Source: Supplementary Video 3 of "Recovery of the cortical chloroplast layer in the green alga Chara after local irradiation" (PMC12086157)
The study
The authors irradiate a small area of living branchlet internodal cells with intense blue light (450-490 nm, a few minutes) and follow the chloroplasts, cytoplasmic streaming and cytoskeleton there. In these giant cells, files of chloroplasts normally sit fixed in the outer cytoplasm (cortex); beneath them the endoplasm streams along actin bundles and can carry some loose chloroplasts.

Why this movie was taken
It is part of the basic description of the cell soon after irradiation; it was filmed 1 hour afterwards. No inhibitor is mentioned. Top left: red chlorophyll fluorescence, from chloroplasts. Top right: bright field. Bottom left: merge. Bottom right: scale bar (50 µm) and clock. 20 frames, about 1.6 s apart, 0.0 to 30.4 s. The frames do not mark the irradiated area or the streaming direction. The related figure panels are single optical sections; this is not stated for the movie.

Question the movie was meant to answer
What do the cortical chloroplasts and the endoplasm look like, and how do they move, if at all, in and around the irradiated area?

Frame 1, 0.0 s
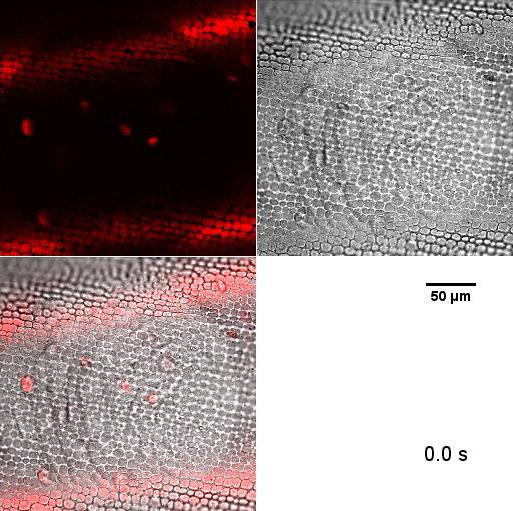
This is part of one giant *Chara* internodal cell. Its outer cytoplasm holds a single layer of chloroplasts, normally fixed in files, and actin bundles along the inner face of these files guide myosin-driven streaming of the endoplasm beneath. Streaming mixes the contents of a cell too large for diffusion and can carry loose chloroplasts. The experiment asks what intense blue light, given locally an hour earlier, has done to the fixed layer and to the moving cytoplasm below it.

The cortical chloroplasts are still in place: bright field shows a nearly continuous mosaic, with files recognisable in many parts. Yet across the middle they give almost no chlorophyll fluorescence, while files along both flanks still fluoresce. The central chloroplasts have probably lost their chlorophyll signal through photobleaching, which would make this the irradiated area. If the fluorescence is a thin optical section, though, a focal plane below the central cortex would also darken it, so the outline of the dark zone need not match the irradiated area.

Several isolated fluorescent bodies lie within the dark zone. They are probably pigmented chloroplasts in the endoplasm, brought in from unirradiated regions, although surviving cortical chloroplasts are possible. Whether they move will help decide; one frame cannot show streaming.

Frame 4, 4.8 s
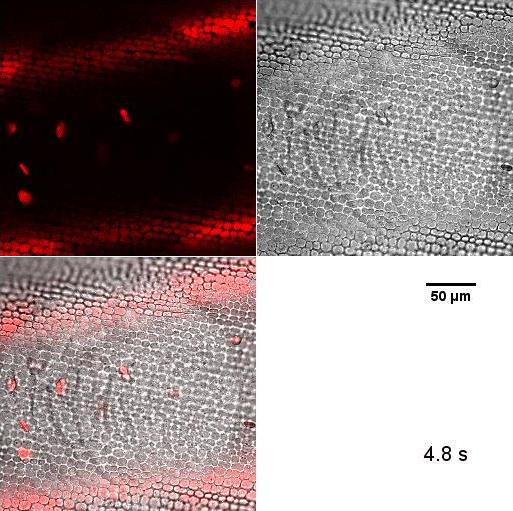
The endoplasm is still streaming beneath a cortex that stays put. The isolated pigmented bodies all travel the same way along the cell, while the chloroplast mosaic keeps its arrangement and the flanks keep their fluorescence. This settles the earlier doubt: the bodies are loose chloroplasts carried by the endoplasm, not cortical survivors. Some switch between broad and narrow outlines, as tumbling discs would, and new ones arrive from upstream.

Flow is uneven. Two bodies in the upstream half of the dark zone move at only about 7–9 µm/s, whereas one farther downstream accelerates from roughly 14 to 27 µm/s. Healthy *Chara* endoplasm streams at about 70 µm/s (PMC8872768). In bright field a stack of curved folds, roughly 20 µm apart and bowing upstream, fills much of the dark zone but not its downstream end. They probably are wrinkles in the endoplasm or tonoplast. Those in the upstream half drift at about 8 µm/s, like the chloroplasts there, so the bulk flow is slow, not just a few bulky organelles. Drive is probably weakened locally, perhaps because actin bundles under the irradiated cortex are disrupted, and endoplasm pushed in from upstream may buckle as it slows; actin is not visible here.

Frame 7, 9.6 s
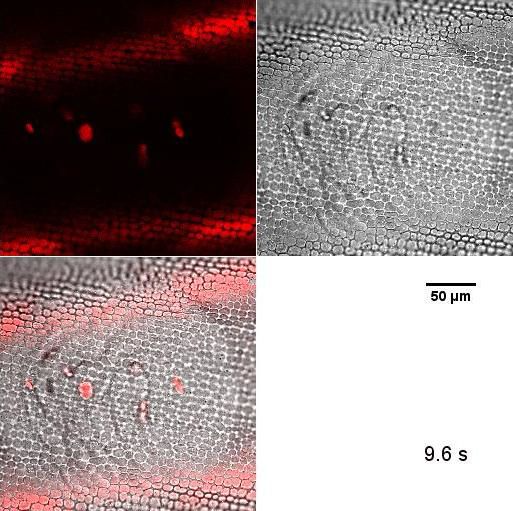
The endoplasm is still slow over the upstream half of the dark zone and speeds up as it leaves. One loose chloroplast there creeps at a steady 5 µm/s, while another farther downstream accelerates from about 10 to 15 µm/s. A third, near the downstream exit, reaches roughly 22 µm/s. That repeats the gradient seen earlier, which suggests a persistent local loss of drive rather than one lagging organelle.

The loose chloroplasts also change depth. Two near the upstream edge fade within a few seconds while a dim one brightens as it advances, probably by leaving and entering the focal plane. Slowed endoplasm may therefore be piling up into a thicker layer.

The stack of curved folds persists across the slow stretch, still bowing upstream. Near the axis of the dark zone the folds drift at about 8 µm/s, but toward the flanks at about 9–11. A centre that lags behind faster sides fits weak central drive, although whether these are folds of endoplasm or tonoplast is uncertain. The cortical chloroplasts remain in place, so the slow flow is not dragging them loose.

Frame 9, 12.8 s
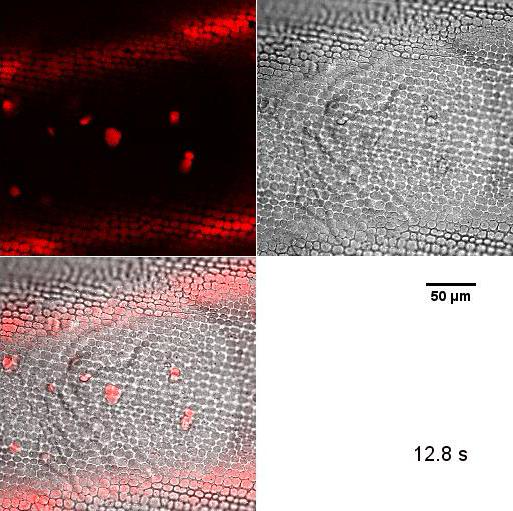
The endoplasm keeps streaming slowly beneath the fixed cortex, and single chloroplasts now gain speed as they cross the dark zone. A broad one in the upstream half goes from about 7 to 10 µm/s, an elongated one farther along from 12 to 16 µm/s, and the one nearest the exit runs at about 23 µm/s before disappearing. This strengthens the case for a stationary zone of weak drive, with intact actin-myosin propulsion probably taking over downstream. A smaller chloroplast beside the broad one moves at only about 5–6 µm/s, so depth or local obstruction also matters.

The curved streaks still bow upstream but shift downstream at roughly the pace of nearby chloroplasts. They therefore probably belong to the moving endoplasm or tonoplast, not the cortex, and their shape fits a lagging centre.

More loose chloroplasts appear at the upstream edge, so supply continues. The darkened cortical chloroplasts neither move nor regain fluorescence.

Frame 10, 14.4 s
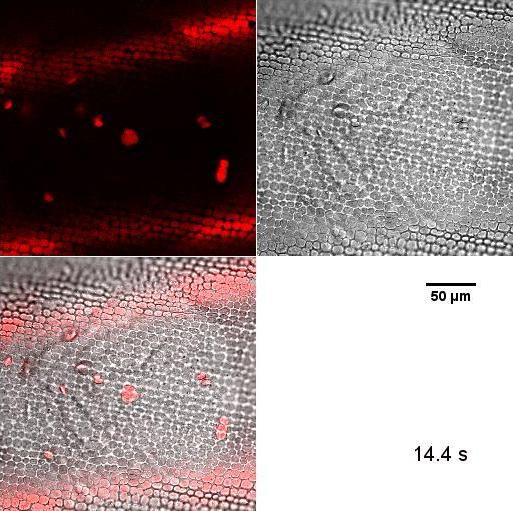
The endoplasm continues to speed up as it crosses the dark zone, beneath cortical chloroplasts that stay fixed and dark. In this interval two small loose chloroplasts in the upstream half move at about 7–8 µm/s and the broad one ahead of them at 11 µm/s. Two more farther downstream reach about 18 and 23 µm/s. The fastest is a lobed body, probably a few chloroplasts stuck together. Its bulk does not hold it back, so size alone cannot explain the slow upstream movement; weak local drive remains the better explanation.

Near one flank, a chloroplast at the upstream edge may have moved at about 21 µm/s, which would fit faster flow beside the slow core. However, a dim neighbour could instead have come into focus there.

Oval bodies also appear upstream in bright field but fluoresce only faintly. They are probably loose chloroplasts outside the fluorescence focal plane, though partial bleaching is possible. One, toward the opposite flank, comes in at nearly 12 µm/s. The curved folds still fill the slow stretch; single folds change shape and contrast as they drift, but the stack as a whole stays, as expected if new wrinkles keep forming where the flow slows.

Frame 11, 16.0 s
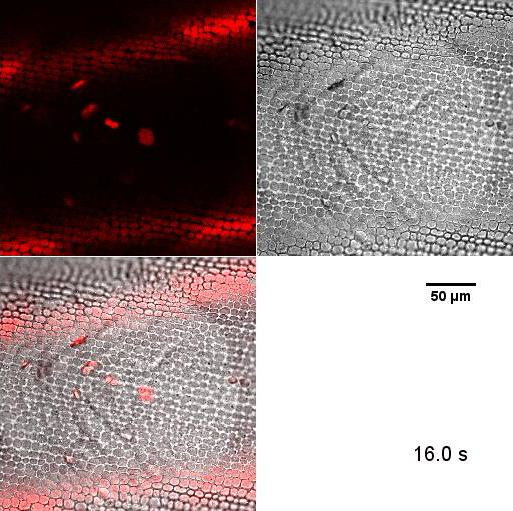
The endoplasm keeps carrying chloroplasts into the dark zone slowly, and they still move faster near its exit. The broad one advances at about 10 µm/s and two smaller ones behind it at about 8–9 µm/s. A downstream body covers at least 18 µm/s and now appears as two adjacent ovals, either separating or turned into a different view.

Depth changes explain much of the flicker in fluorescence. Two upstream bodies that were faint now fluoresce strongly, one as a narrow, probably edge-on disc, so bleaching cannot explain their earlier dimness. Conversely, the downstream pair has dimmed but remains clear in bright field. The lobed body has gone, probably carried out of view.

The edge-on body, near one flank, is also the first to be caught slowing: it came in at nearly 12 µm/s and now makes only about 6–8. A chloroplast near the opposite flank moves at about 13. Fast flow beside a slow core is thus too simple for the chloroplasts, and drive or obstruction probably varies from place to place. The cortical mosaic stays fixed and dark.

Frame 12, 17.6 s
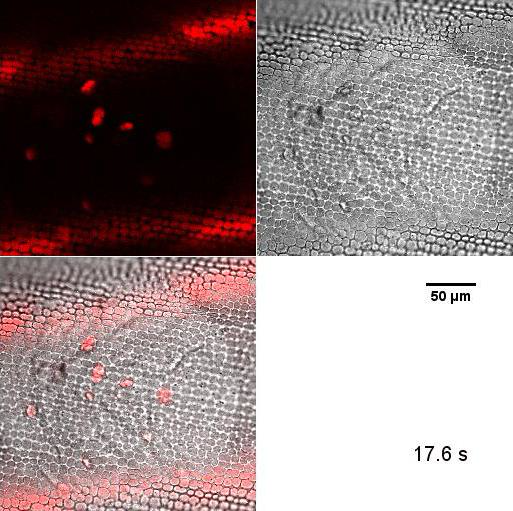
The endoplasm is stretching out along its path as it crosses the dark zone: each chloroplast in the leading train moves faster than the one behind it. The broad one moves at about 11 µm/s, the next at 10 and the third at 6–7, so the gaps between them widen. This fits drive recovering downstream. Because cytoplasm is nearly incompressible, slow upstream endoplasm would probably be thicker and thin out as it accelerates, consistent with the suspected pile-up.

Speed does not depend on distance along the cell alone. Chloroplasts near the two flanks still differ, at roughly 6 and 11 µm/s, and the third in the train travels obliquely across the files, suggesting a local detour or sideways flow. Several change outline, probably by tumbling.

A dark clump upstream advances in bright field with almost no fluorescence; it is probably chloroplasts outside the focal plane. Another chloroplast appears upstream, and the pair near the exit has left. The cortical mosaic remains fixed and dark.

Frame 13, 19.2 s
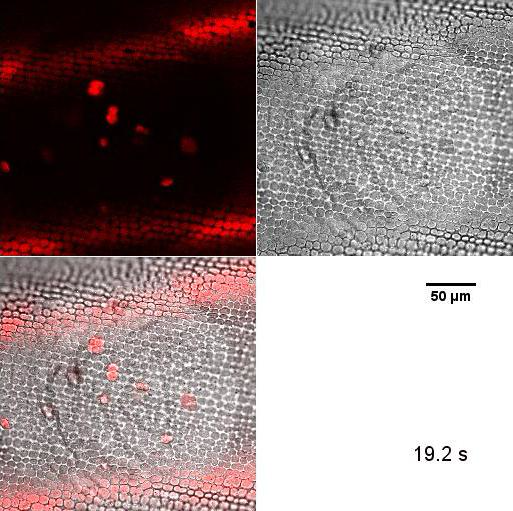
The endoplasm is still accelerating toward the downstream side, and its stretching is now concentrated at the front of the train. The broad chloroplast speeds up to about 16 µm/s, while the next two and a small companion all move at 9–10 µm/s. Only the foremost gap widens clearly, suggesting that drive recovers over a fairly short distance, not gradually across the dark zone.

A large lobed body near one flank creeps at about 5 µm/s, while a chloroplast near the opposite flank, at a similar distance along the cell, moves at about 11. So does a clump on the lobed body's own outer side, visible mainly in bright field, and the folds around it move at 9–12. The lobed body itself is therefore being held back, probably by rubbing against the cortex or lying at another depth, and its slowness does not mark one slow side of the cell. Its lobes and the third body's two-part outline suggest chloroplasts stuck together, though a dividing chloroplast is possible. Since that third body moves at about 9 µm/s, clumping alone is not enough to slow a body this much.

The upstream dark clump advances at a similar 8–9 µm/s with only a trace of fluorescence, supporting out-of-focus chloroplasts. The cortical mosaic stays fixed and dark.

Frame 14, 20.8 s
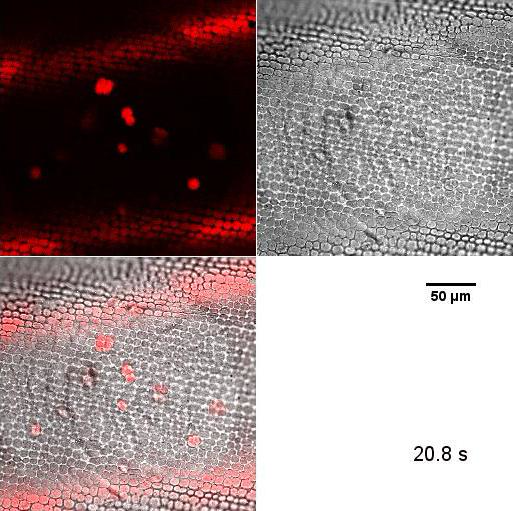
The endoplasm again seems to be slow only within the dark zone. A chloroplast entering from upstream covers about 19–20 µm/s, while a dim one just ahead and the dark clump beside the train make only about 9. If the newcomer brakes too, drive is weak locally and cytoplasm would pile up there; a different depth or lane could also explain a single fast entry.

Downstream recovery is clearer. A chloroplast between the train and one flank rises from about 12 to 17 µm/s at about the distance along the cell where the broad one sped up earlier; the broad one now reaches about 18. Two followers rise only to about 12, so acceleration is mild at first, then steep. The lobed cluster near the opposite flank stays at 5–6, while the clump on its outer side passes at about 11.

The accelerating chloroplast's outline turns from narrow to round, consistent with a tumbling disc. The cortical mosaic remains fixed and dark.

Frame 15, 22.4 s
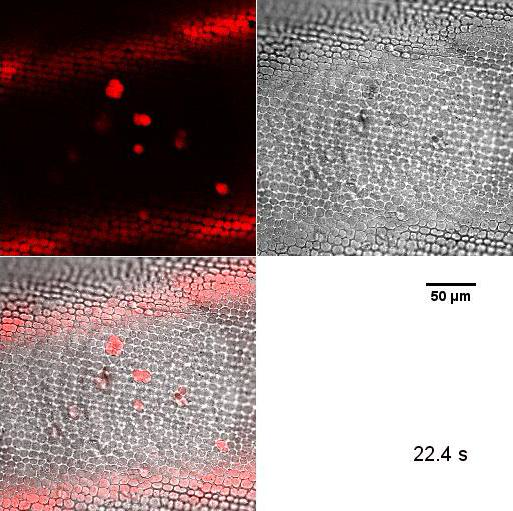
The endoplasm now gives stronger evidence of braking as it enters the dark zone. The chloroplast that came in at about 20 µm/s has slowed to about 13 µm/s, and the body ahead makes only about 7. It has almost lost its fluorescence, probably through a change of depth, but stays distinct in bright field, so the match is fairly secure.

The lobed cluster remains the exception. At similar distances along the cell it moves at 6–7 µm/s, the two-part body at 9, its small companion at 10, and a small chloroplast beside the opposite, fluorescing flank at 13–14. However, the clump on the cluster's own outer side makes 10, and folds next to it 9–11. Flow is thus faster on both sides of the cluster, so drag on the cluster or a different depth explains its lag better than weaker drive across one side of the cell.

The two-part body has swung its long axis into line with the flow, consistent with rotation in local shear. Downstream, chloroplasts still reach 14–18 µm/s and the broad one has disappeared. The cortical mosaic remains fixed and dark.

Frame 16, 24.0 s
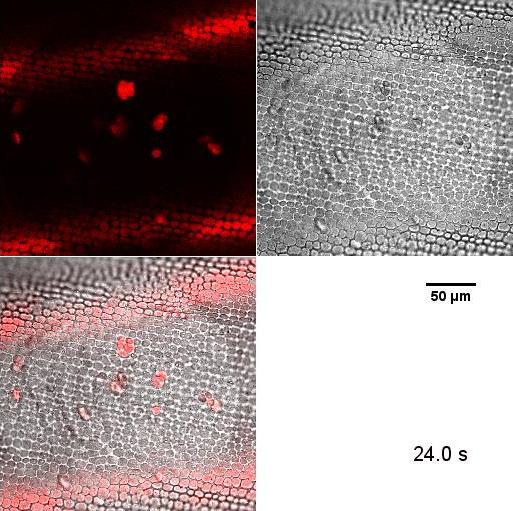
The endoplasm still gains speed as it crosses the dark zone, and only the lobed cluster falls out of step. The small chloroplast beside the fluorescing flank drops to about 12 µm/s, matching the two-part body and its companion at 11–12, and the clump on the cluster's outer side makes about 10. The cluster makes only about 7 while folds around it advance at 10–13. It is therefore probably slipping behind the endoplasm, perhaps rubbing against the stationary cortex, and does not report a lane of weak drive.

Some local shear probably exists: the two-part body has swung away from the flow axis, and the downstream pair, moving at about 20 µm/s, appears to turn in the same sense. Tumbling out of the image plane could look similar.

The chloroplast that entered fast now makes roughly 9–10 µm/s, consistent with continued braking. More chloroplasts have appeared at the upstream edge. Close to the fluorescing flank, ovals clear only in bright field are carried along too, probably at about 15–20 µm/s, so streaming there is at least as fast as in the middle of the dark zone. The cortical mosaic remains fixed and dark.

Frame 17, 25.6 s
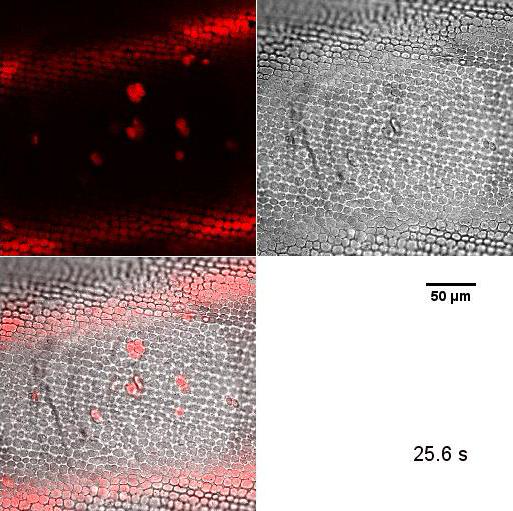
The endoplasm is still slowest within the upstream half of the dark zone: the newest chloroplast enters at about 12 µm/s, one ahead of it makes only 8, the next 10, and the two-part body and its companion now both reach about 14. The downstream pair runs at roughly 14–17 as it dims. This slow-then-fast profile supports a local loss of drive, although it compares different chloroplasts.

The lobed cluster still makes only about 6 µm/s, while the dim group beside it, at almost the same distance along the cell, makes 10 and nearby folds 10–13. Drag on the cluster itself remains likely. The two-part body has rotated as if its side nearer the cluster lagged, consistent with local shear.

The clump on the cluster's outer side now brightens in chlorophyll fluorescence as two bodies. It has been approaching steadily in bright field, at about 10–11 µm/s for several seconds and now at about 14, so it has moved into the focal plane while accelerating toward the exit. The folds still fill the slow stretch, with one dark, slanting fold prominent upstream. The cortical mosaic remains fixed and dark.

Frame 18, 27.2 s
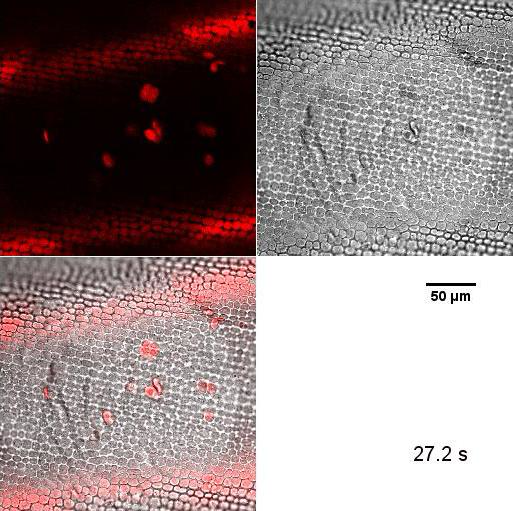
The endoplasm still brakes on entering the dark zone and speeds up on leaving it, and another chloroplast shows the braking individually. The newest arrival, which came in at about 12 µm/s, makes only about 7, and the next one ahead makes 7–8. Farther on, the formerly dim central group reaches about 12, the two-part body about 15 and its companion 18. The clump near the cluster's outer flank rises to about 15. A persistent stretch of weak drive explains this better than differences between chloroplasts.

The lobed cluster, which had crept at 4–7 µm/s, now rises to about 8, but it still trails both the central group abreast of it and the folds beside it, at about 11. The two-part body swings toward the flow axis, its side nearer the cluster's flank lagging, while its companion on the far side pulls ahead. Shear around the cluster could do this.

The folds drift downstream at roughly chloroplast speed, supporting wrinkles in endoplasm or tonoplast. The cortical mosaic stays fixed and dark.

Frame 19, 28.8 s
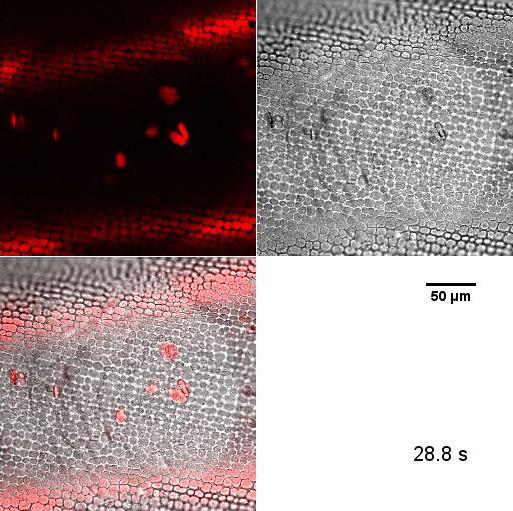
The endoplasm recovers its speed strongly as it leaves the slow stretch, and several chloroplasts accelerate individually. The central group rises from about 12 to 17 µm/s and the lobed cluster from 8 to about 13. The two-part body, if it is the dim body now at the downstream edge, reaches roughly 25 µm/s. The cluster now moves about as fast as the folds beside it, at about 12, so whatever held it back has released it: probably contact with the cortex or a slower depth, since its bulk has not changed much. Even so, it still falls behind the central group that was abreast of it.

Upstream, the latest arrival is down to about 6 µm/s and the next one ahead makes about 8. Two narrow, probably edge-on chloroplasts have appeared behind them; if they flowed in, they entered at about 14 µm/s or more, again faster than those ahead. This pattern fits braking where actin-based propulsion is probably impaired, then renewed drive downstream.

The central group now shows two arms joined in a V, suggesting chloroplasts stuck together and tumbling. The cortical mosaic stays fixed and dark.

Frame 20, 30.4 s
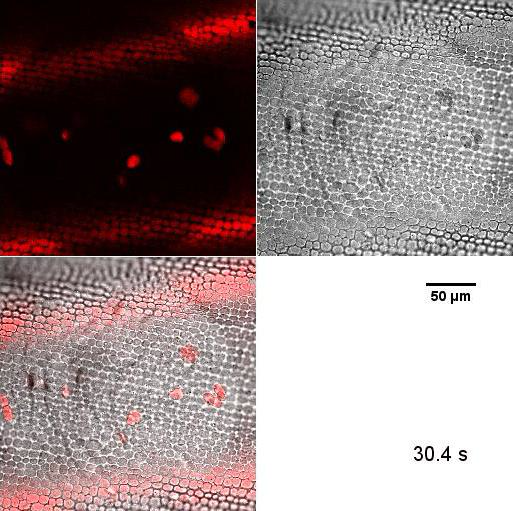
The endoplasm still slows inside the dark zone and speeds up toward its exit, so the pattern persists to the end of the movie. The V-shaped central group accelerates from about 17 to 22 µm/s and its companion behind reaches about 16, while the lobed cluster stays near 12. In the slow stretch, chloroplasts still make only 6–8 µm/s, as do the folds, at about 8–9.

The narrow upstream pair moves at roughly 10–13 µm/s, faster than the chloroplast ahead, supporting slower flow farther in. Both remain distinct in bright field but almost lose fluorescence, probably by leaving the focal plane, since bleaching this fast is unlikely. Two end-to-end chloroplasts arrive behind them, and the V opens into several lobes, consistent with a tumbling clump.

Throughout, the cortical chloroplasts stay fixed and dark. One hour after irradiation, streaming therefore persists but is probably impaired locally; similar irradiation is reported to impede streaming temporarily (PMC4493373). Disrupted actin bundles or altered myosin activity could cause this; obstruction by thickened endoplasm also remains possible, and this movie cannot separate them.

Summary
In this giant *Chara* cell, a fixed cortical layer of chloroplasts lies above endoplasm that normally moves by myosin along actin bundles, mixing a cell too large for diffusion. One hour after irradiation, the cortical chloroplasts keep their arrangement from 0.0 to 30.4 s. The central ones give almost no chlorophyll fluorescence, probably because they were bleached, while those along both flanks still fluoresce.

Beneath them the endoplasm streams steadily in one direction, carrying fluorescent chloroplasts singly and in clumps, probably from outside the irradiated area. They mostly creep at about 5–10 µm/s in the upstream half of the dark zone and reach 15–27 µm/s toward its exit. A stack of curved folds, bowing upstream, fills the slow stretch in every frame and moves at 8–9 µm/s along its middle, so the bulk flow is slow, not just the chloroplasts. Single chloroplasts brake after entering (12.8–17.6, 19.2–24.0 and 24.0–28.8 s) and accelerate before leaving (the broad one from 12.8 to 20.8 s). Local loss of actin-myosin drive could explain this, but the movie does not show actin.

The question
The movie answers partly. Every frame shows the cortical chloroplasts in place and the central ones dark, with no visible movement over 30 s; slower changes would be missed. In other work on this treatment, bleached chloroplasts detached within about 2 h (PMC4493373), so this is probably a stage before detachment. Endoplasm and loose chloroplasts clearly keep moving, slowly upstream and faster downstream.

It does not by itself establish that irradiation caused the slowing: the irradiated area is unmarked and the cell was not filmed beforehand. Comparisons support it. In the study's movie of rotational streaming in another cell, loose chloroplasts travel at roughly 100–120 µm/s; in its 1-day window, they drop from about 35 to 20–25 µm/s on entering and some speed up on leaving. The same kind of irradiation is reported to impede streaming temporarily (PMC4493373). Bleaching is also likely but unproven: the central cortex still fluoresces at about 40% of flank level in those two movies, yet a thin section below the cortex can leave unirradiated chloroplasts dark, as in the study's neutral-line movie.

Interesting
1. Braking then recovery. I am confident that endoplasm slows after entering and accelerates before leaving, because chloroplasts and folds agree; the cause is open. Imaging labelled actin while tracking particles by depth, before and after irradiation, would test it.

2. A stack of folds only where flow is slow. The folds lie roughly 20 µm apart, their middle lags behind their sides, and they disappear where flow speeds up. Endoplasm or tonoplast probably buckles as incoming cytoplasm is compressed and is smoothed as it stretches. Their presence and motion are clear; their identity is a guess. Tonoplast labelling with fast z-stacks would test it.

3. A cluster out of step. The lobed cluster crept at about 4–7 µm/s from 16.0 to 25.6 s while folds on every side of it and chloroplasts on both flanks passed at 9–13, then joined them at 12–13. It was probably rubbing on the cortex or lying at another depth. Imaging its distance from the cortex would tell.

